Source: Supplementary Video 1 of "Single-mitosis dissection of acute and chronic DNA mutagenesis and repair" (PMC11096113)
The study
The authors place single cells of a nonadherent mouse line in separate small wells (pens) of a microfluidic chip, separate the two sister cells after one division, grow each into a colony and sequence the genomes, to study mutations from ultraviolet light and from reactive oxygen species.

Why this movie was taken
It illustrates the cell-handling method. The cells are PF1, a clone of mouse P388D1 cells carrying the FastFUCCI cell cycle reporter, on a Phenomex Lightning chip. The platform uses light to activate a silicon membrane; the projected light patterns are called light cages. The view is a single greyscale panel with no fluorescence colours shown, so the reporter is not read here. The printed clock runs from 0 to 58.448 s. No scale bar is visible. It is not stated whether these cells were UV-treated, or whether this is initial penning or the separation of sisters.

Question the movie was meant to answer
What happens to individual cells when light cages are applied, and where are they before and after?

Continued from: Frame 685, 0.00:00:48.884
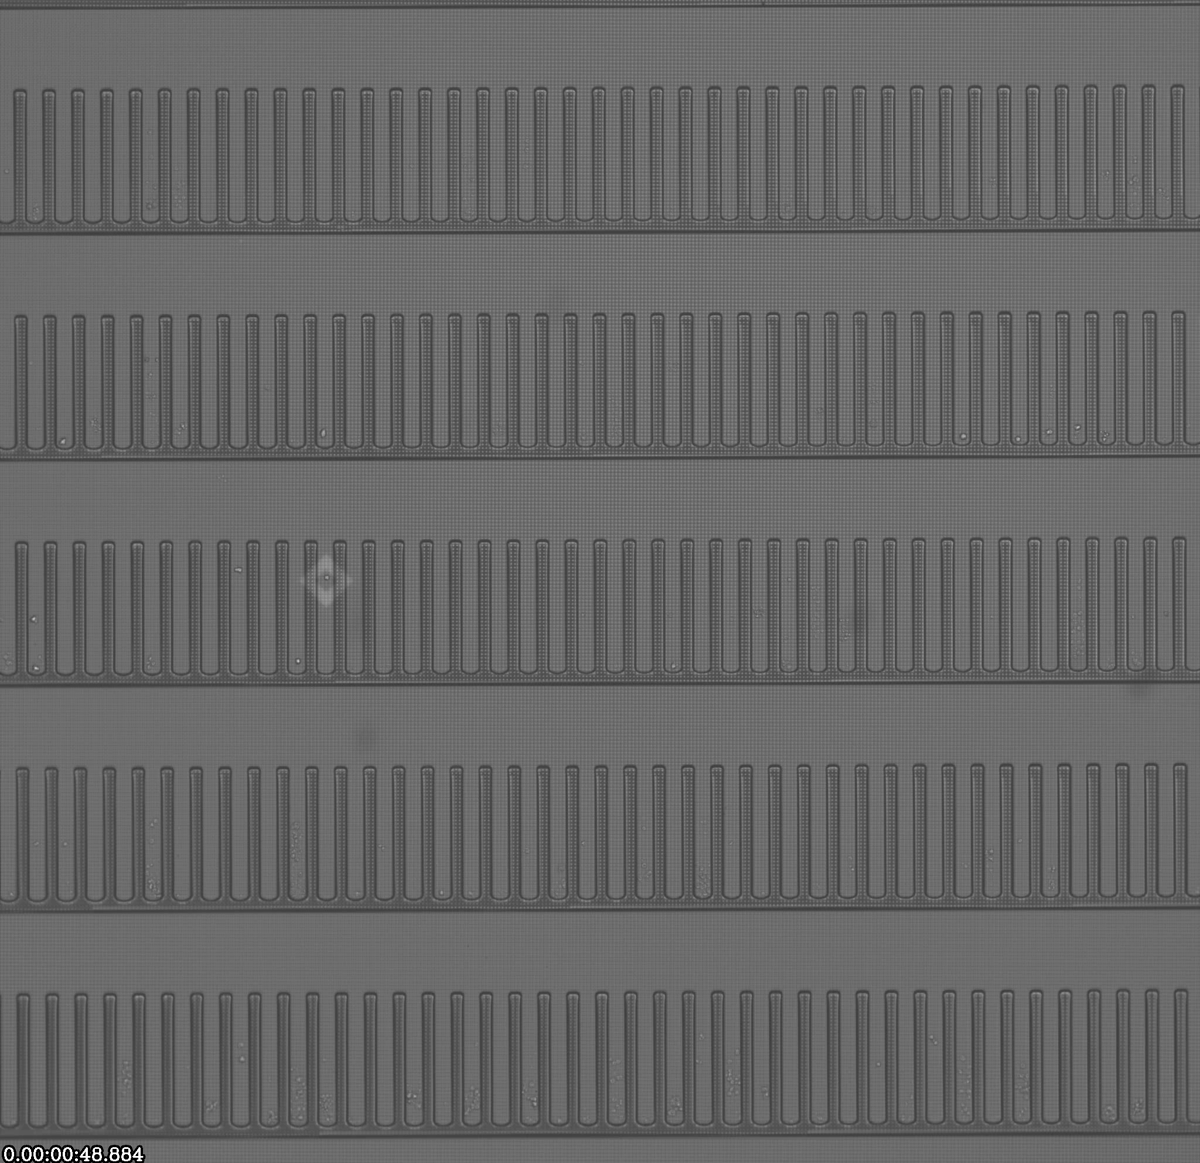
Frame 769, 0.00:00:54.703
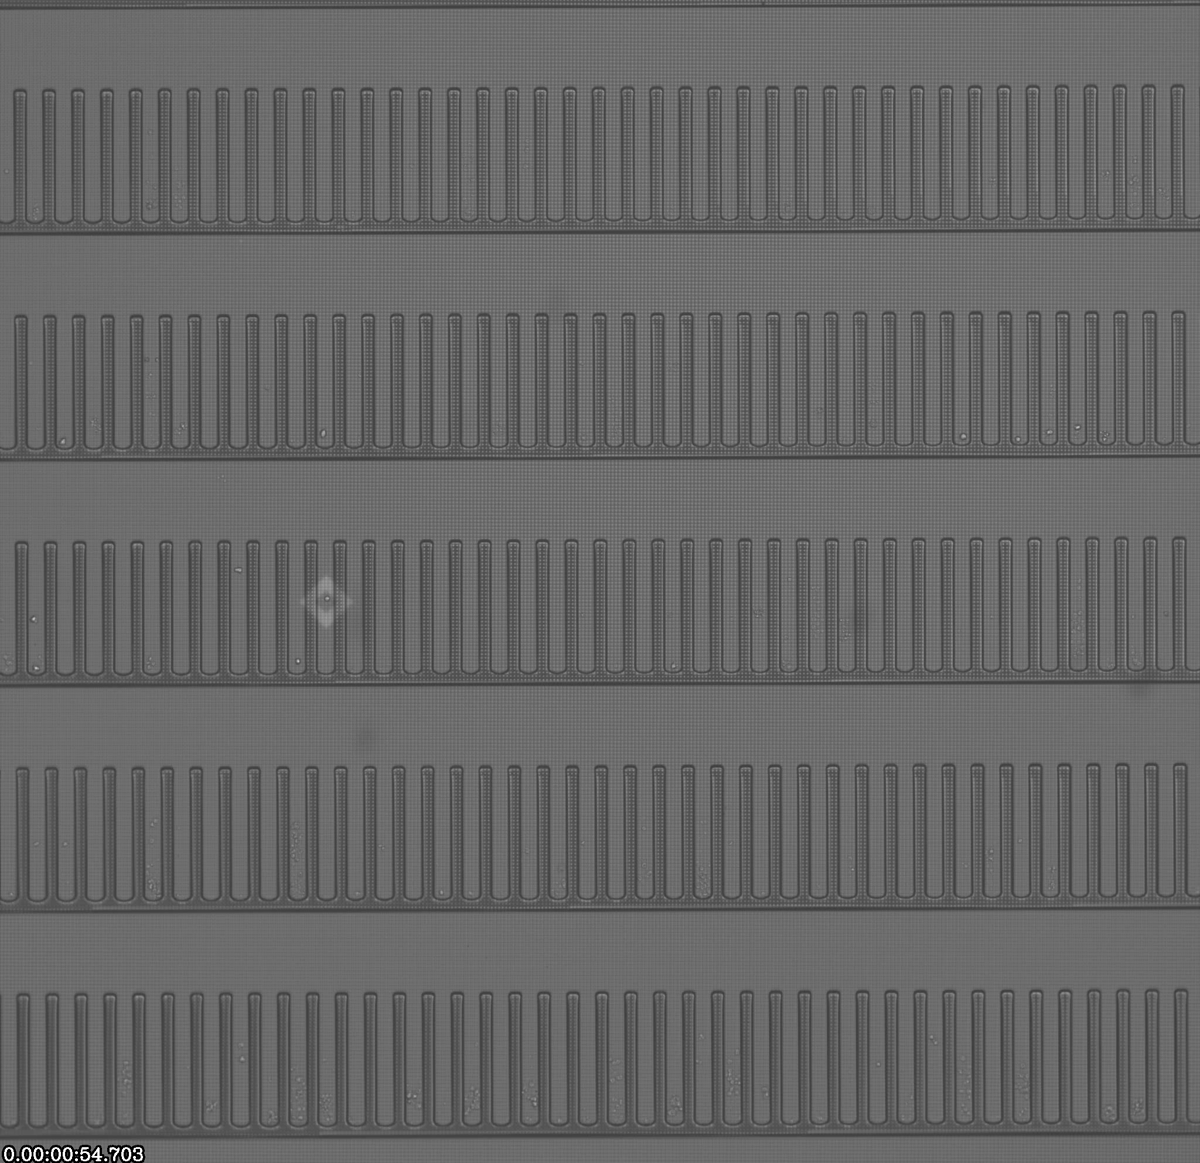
The cage is still driving the PF1 cell deeper into its new pen. It covers about another 16% of the pen's length in 5.8 s and now lies just over two-fifths of the way in. The pace matches that of the earlier legs, so the programmed cage speed probably sets it rather than anything the cell does. Side walls close to a cell should add some drag, yet its small lag toward the channel side has not visibly grown, so the light-driven force appears to have strength to spare.

Going deeper brings the cell nearer its possible sister in a straight line, but lengthens the only open route between them, out of one mouth and into the other. For keeping the lineages apart, that open route matters more. The cage's side corner still lies well short of the sister's depth, and the sister has not moved. The cage remains on, so retention after release is still untested.

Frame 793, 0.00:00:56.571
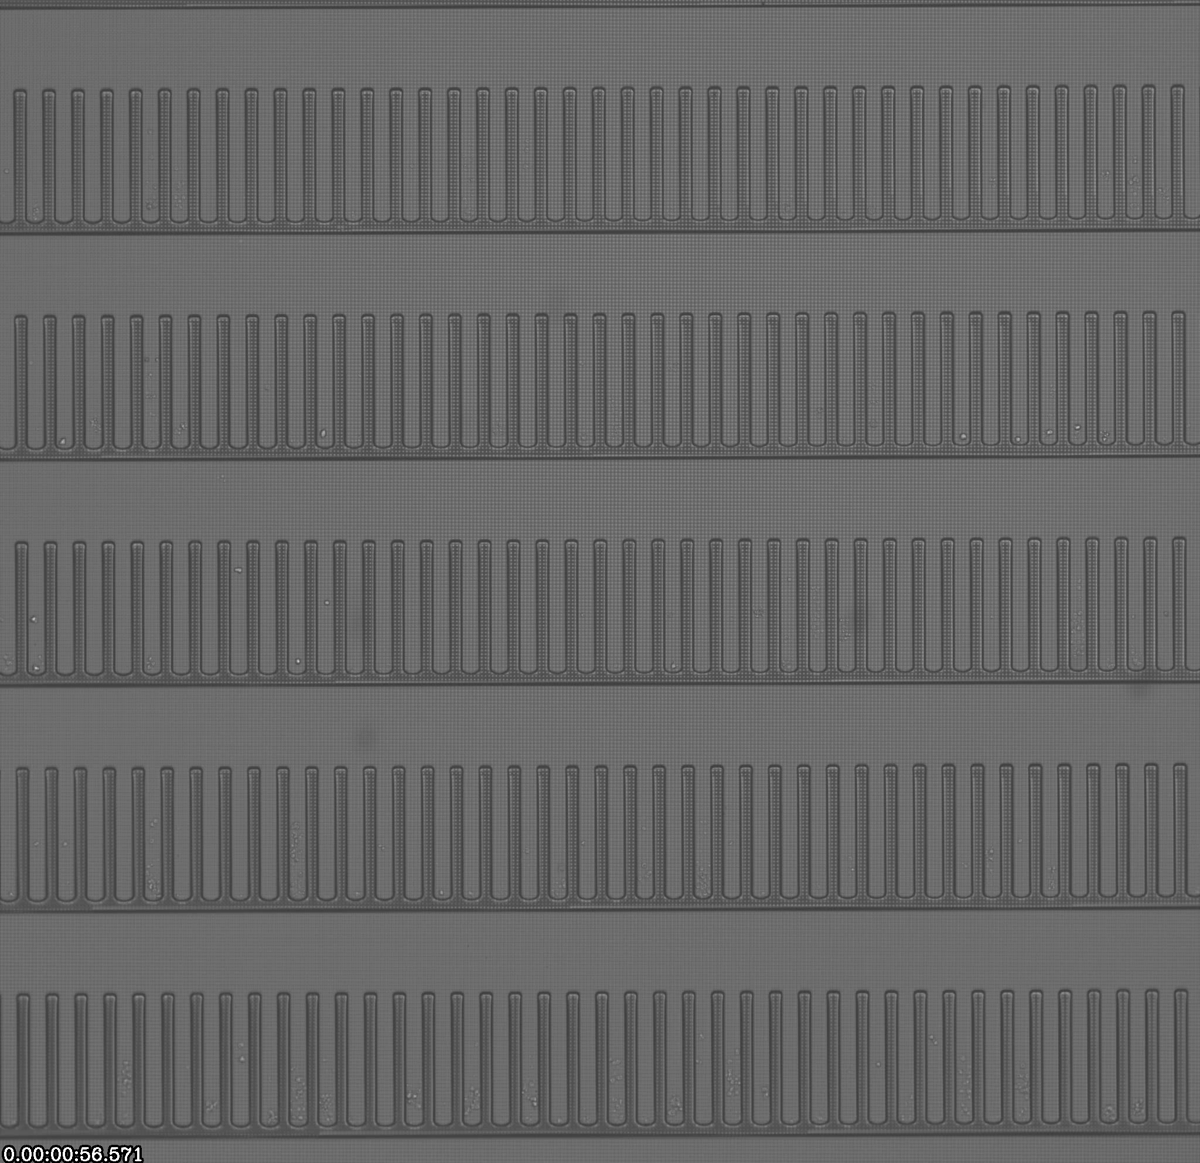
The PF1 cell has been released inside its new pen, which completes the transfer. Its cage pushed it inward by only about another 3% of the pen's length, then switched off between about 55.9 and 56.2 s. The cell now rests a little short of halfway in, with no visible drift or rebound in the first 0.4 s or more. As with the release in the channel, its stillness fits a light-driven push that ends with the light, leaving fluid drag to stop the cell at once.

From here, the pen walls and still fluid must keep it in place rather than the field. This brief rest doesn't yet test retention under culture flow.

Its possible sister hasn't moved from near the closed end next door, so two cells that began in one pen now occupy adjacent pens. If they are sisters, each can found a separate colony for sequencing. The released cell still looks intact and round, but viability and kinship remain unshown.

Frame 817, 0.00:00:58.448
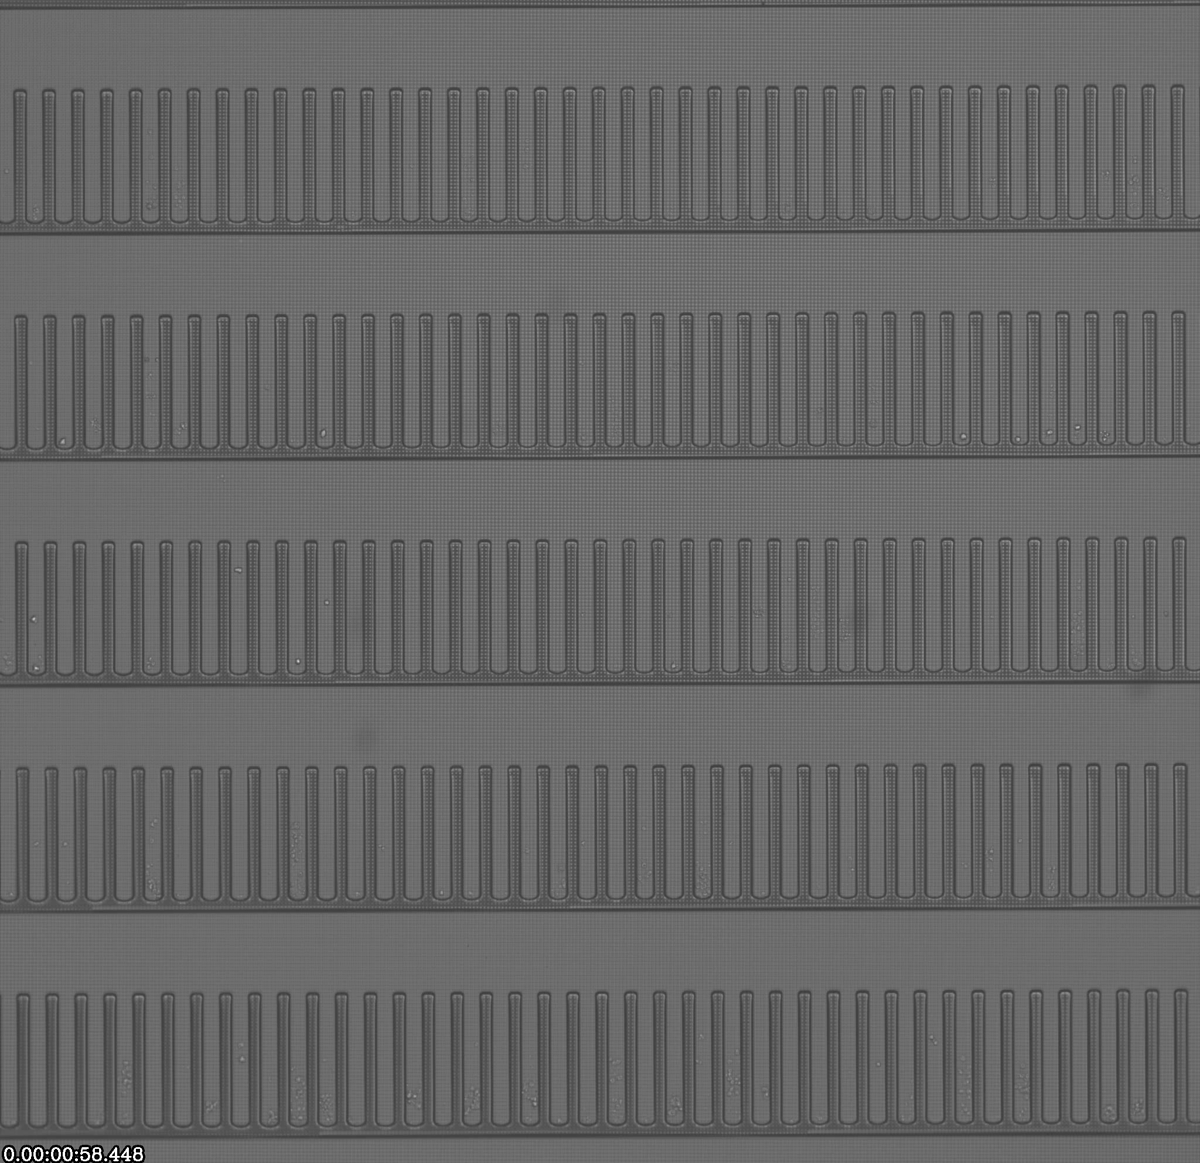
The transferred PF1 cell stays where it was released, a little short of halfway into its new pen. No cage has reappeared, and the cell shows no visible drift over these 1.9 s, or for more than 2 s since the light went off. While caged, it would have covered about 5% of the pen's length in this time, so its rest supports the view that the field drove its travel. Nearly still fluid and the cell's slow diffusion are enough to explain why it stays, though weak settling onto the floor could contribute.

Its possible sister remains near the closed end next door, so the movie ends with one cell moved by one pen and the other left in place. The second cage moved no visible cell. That separation is what would let sister genomes be compared, but kinship, survival, division and retention under culture flow all lie beyond this one-minute record.

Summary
PF1 cells are nonadherent, so a modest force can move them. Projected light makes the silicon locally conductive, and the resulting uneven electric field probably repels a cell from the lit walls, as in optoelectronic tweezers elsewhere (PMC11914063), so a moving cage pushes it along. At 0 s one cell sat caged near its pen mouth, with a second cell, possibly its sister, near the closed end. The caged cell crept outward from the first frames at 2-3% of a pen length per second, crossed the mouth at about 8-9 s and was released in the channel at about 15 s. It rested for about 8 s, drifting only a quarter of its diameter, was re-caged at 23.0-23.1 s, then travelled along the channel until about 32-33 s. It turned into the adjacent, apparently empty pen, crossing the mouth at about 38-39 s. The cage switched off at about 56 s, leaving the cell just short of halfway in, where it stayed until 58.4 s. The possible sister only crept toward the closed end by about a third of its diameter in the whole minute. A second cage carried no visible cell and switched off at about 11 s.

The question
A caged cell follows its light pattern, stops when the light goes off, and ends in the neighbouring pen, while uncaged cells shift by no more than a fraction of a diameter. The movie answers this clearly for one cell. The 0 s frame shows the starting pen, 9.1 s the exit, 23.1 s recapture in the channel, 48.9 s travel inside the new pen and 58.4 s the final position. The rests at 15-23 s and after 56 s show that travel depends on the cage. The answer is only partial for cells in general, because the second cage was empty. Kinship, survival and the repulsion mechanism are not shown directly.

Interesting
1. The two cells in the first pen began about two-thirds of a pen length apart. Freshly divided sisters should lie close together, so they may have been moved earlier, crawled apart (P388D1 is macrophage-like), or never been sisters. The separation is certain, its cause unknown. Imaging from before division would decide.

2. The second cage moved without a cell, while one elongated body remained deep in that pen, slowly changing its outline or tilt. The cage's target may have been missed or lost, and the body may be one cell or a touching pair, perhaps sisters not yet parted. The empty cage is fairly certain, the rest a guess. Earlier frames and repeated trials would show how often capture fails, and at what point.

3. The transported cell lagged slightly behind the cage's centre, on the trailing side in each direction, and fell back only once the cage began to move. This fits drag balanced by repulsion, with moderate confidence. Varying cage speed until cells escape would measure the force. Comparing cells by size, FastFUCCI phase and viability would test whether some states are harder to move, which could bias which sisters are sequenced.

